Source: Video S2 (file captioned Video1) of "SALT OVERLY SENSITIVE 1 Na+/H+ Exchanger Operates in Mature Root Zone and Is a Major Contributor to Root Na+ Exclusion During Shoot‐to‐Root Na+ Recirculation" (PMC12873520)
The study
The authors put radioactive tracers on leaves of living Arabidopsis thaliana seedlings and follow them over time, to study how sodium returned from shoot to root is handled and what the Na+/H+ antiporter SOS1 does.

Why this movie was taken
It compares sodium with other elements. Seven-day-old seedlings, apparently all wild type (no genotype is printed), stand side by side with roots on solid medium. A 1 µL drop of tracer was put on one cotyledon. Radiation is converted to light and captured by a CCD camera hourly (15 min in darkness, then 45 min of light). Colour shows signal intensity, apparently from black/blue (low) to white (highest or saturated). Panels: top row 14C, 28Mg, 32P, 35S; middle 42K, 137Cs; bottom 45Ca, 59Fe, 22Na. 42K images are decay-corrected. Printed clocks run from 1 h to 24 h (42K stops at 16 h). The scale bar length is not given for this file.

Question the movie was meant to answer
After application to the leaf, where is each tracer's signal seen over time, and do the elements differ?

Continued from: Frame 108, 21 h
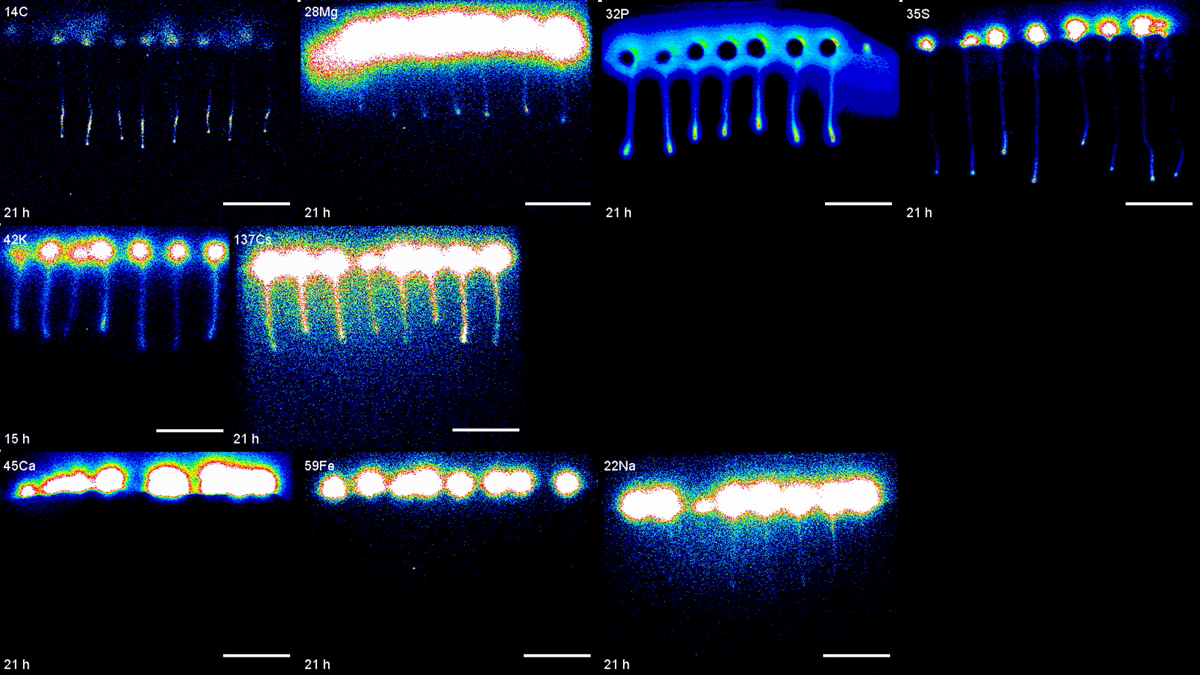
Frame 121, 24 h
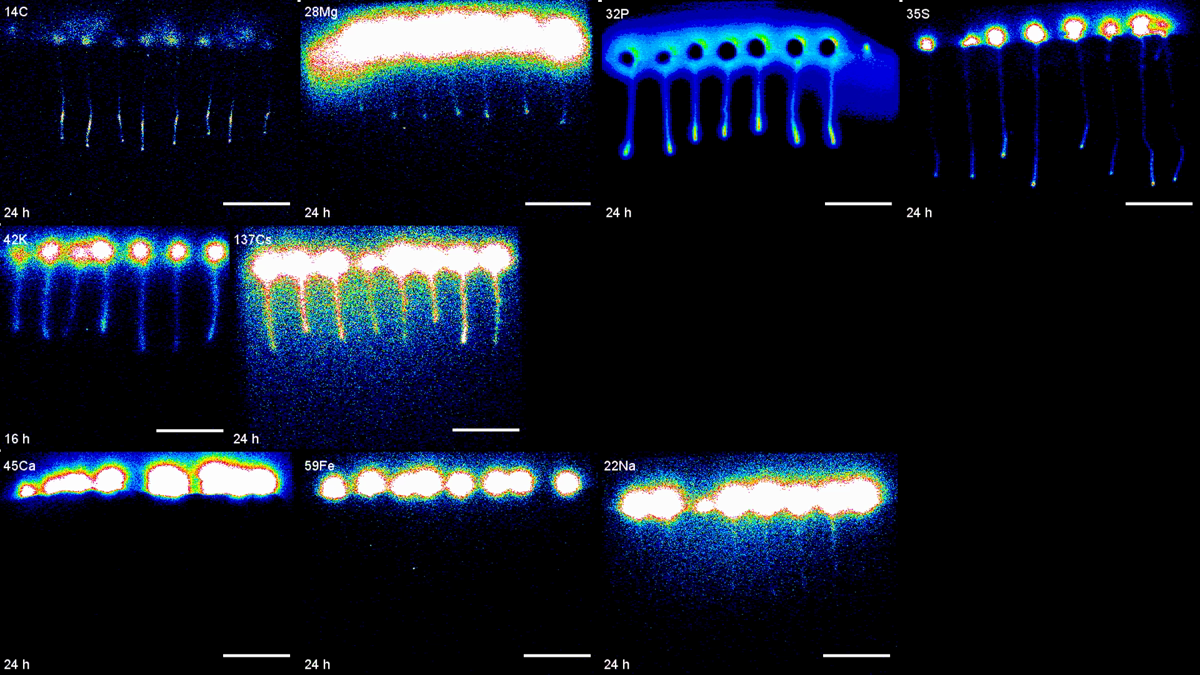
The seedlings stay close to the balance reached at 21 h, with slow growth the main visible process. 35S tips, and slightly the 14C tips, move farther from the shoot while remaining labelled, consistent with growing cells keeping or still receiving both elements. Caesium and, over its one added hour, 42K hold along the roots. 32P is steady, and the weak 28Mg points only flicker.

Sodium does not rebuild. One short 22Na streak below a shoot persists amid haze, so any remaining export is probably matched by clearance, through efflux or xylem return. This movie has no SOS1 mutant, but in the study's companion movie sos1 roots fill within hours and still hold sodium at 24 h beside wild-type roots that have faded. SOS1 is therefore probably needed for clearance, by a route neither movie identifies.

Over the day, carbon, phosphorus, sulphur and, weakly, magnesium favour tips, potassium and caesium stay along the root, and sodium passes through. 45Ca and 59Fe never show clear root signal. Because 35S and 14C emit weaker beta particles yet are visible, poor radiation escape is an unlikely explanation; poor phloem loading, or export below detection, is likelier.

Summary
The seedlings behave as source-sink systems: tracer that enters cotyledon cells and phloem can descend and be unloaded in the root, where it is built in, held or lost. 14C marked all eight root tips by 2 h. 32P and 35S followed from 3 to 5 h, and 32P also labelled the root axis. Growing tip cells probably use all three for new material.

Sodium entered roots by 2 h, strongest near the shoot, then rose and fell in individual roots. One brightened sharply at 12 h, and most had faded by 18 h, so clearance probably outpaced supply. Potassium appeared from 3 h on its own clock and caesium from about 5 h. Both built up along the root and stayed; 137Cs levelled off from about 16 h, suggesting retention. 28Mg gave weak tip points from 7 h, at seven roots by 12 h and stronger by 15 h. 45Ca and 59Fe never showed clear root signal. After 18 h, changes were small, mainly slow tip advance.

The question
The elements clearly differ. At 5 h, 14C, 32P and 35S mark tips, while 22Na streaks fade away from the shoot. At 12 h, 137Cs lies along all eight roots, 42K (clock 9 h) along most, and 28Mg forms weak tip points. At 18 and 24 h, 137Cs and 42K (clock 13 and 16 h) remain while 22Na has largely gone; 45Ca and 59Fe stay at the shoot, within detection. The movie answers where and when signal appears clearly, but only partly explains why. Panels differ in sensitivity and most drops saturate, so amounts cannot be compared. A few drops also seem to have leaked, so haze around the 22Na and 137Cs roots is not evidence of root efflux. SOS1's part is not tested here, but in the companion movie *sos1* roots fill within hours and stay strongly labelled to 24 h, while the two clearly labelled wild-type roots peak at 2 h and fade. Sodium therefore reaches the root without SOS1, and clearance probably needs it. Whether it leaves to the medium or the xylem is not shown; modelling places SOS1 activity both in outer root cells and in the stele, where it would load the xylem (PMC6759596).

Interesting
1. Most roots carry sodium in unsynchronised pulses: individual roots peak at about 5, 7, 9 and 13 h, although one holds a steady streak from 2 to 10 h. I am confident of the rises and falls, but not their cause: uneven cuticle entry, phloem loading or clearance are possible. Hourly counting of shoot, root and medium in wild type, *sos1* and *hkt1* plants, with drops kept off the medium, would separate these.

2. In several 14C roots, the strongest segment at 24 h lies near where the tip was at about 5 h, with a small tip point ahead. Carbon from an early export peak may have been fixed into cells since left behind by growth. I am fairly sure of the pattern, less of the chemistry; tracking cells and fractionating segments for wall and soluble carbon would test it.

3. Labelled root ends advance at different rates. Between 12 and 24 h they move about 0.2 to 0.3 of the scale bar in 35S, 0.15 in 14C and 0.1 in 28Mg, less than 0.15 and unevenly in 32P, and less than 0.1 in most 137Cs roots. Growth may be slowed by radiation dose or plant condition, or newly grown tissue may stay unlabelled by caesium. I hold this weakly; bright-field growth tracking with lower doses and non-radioactive controls would decide.

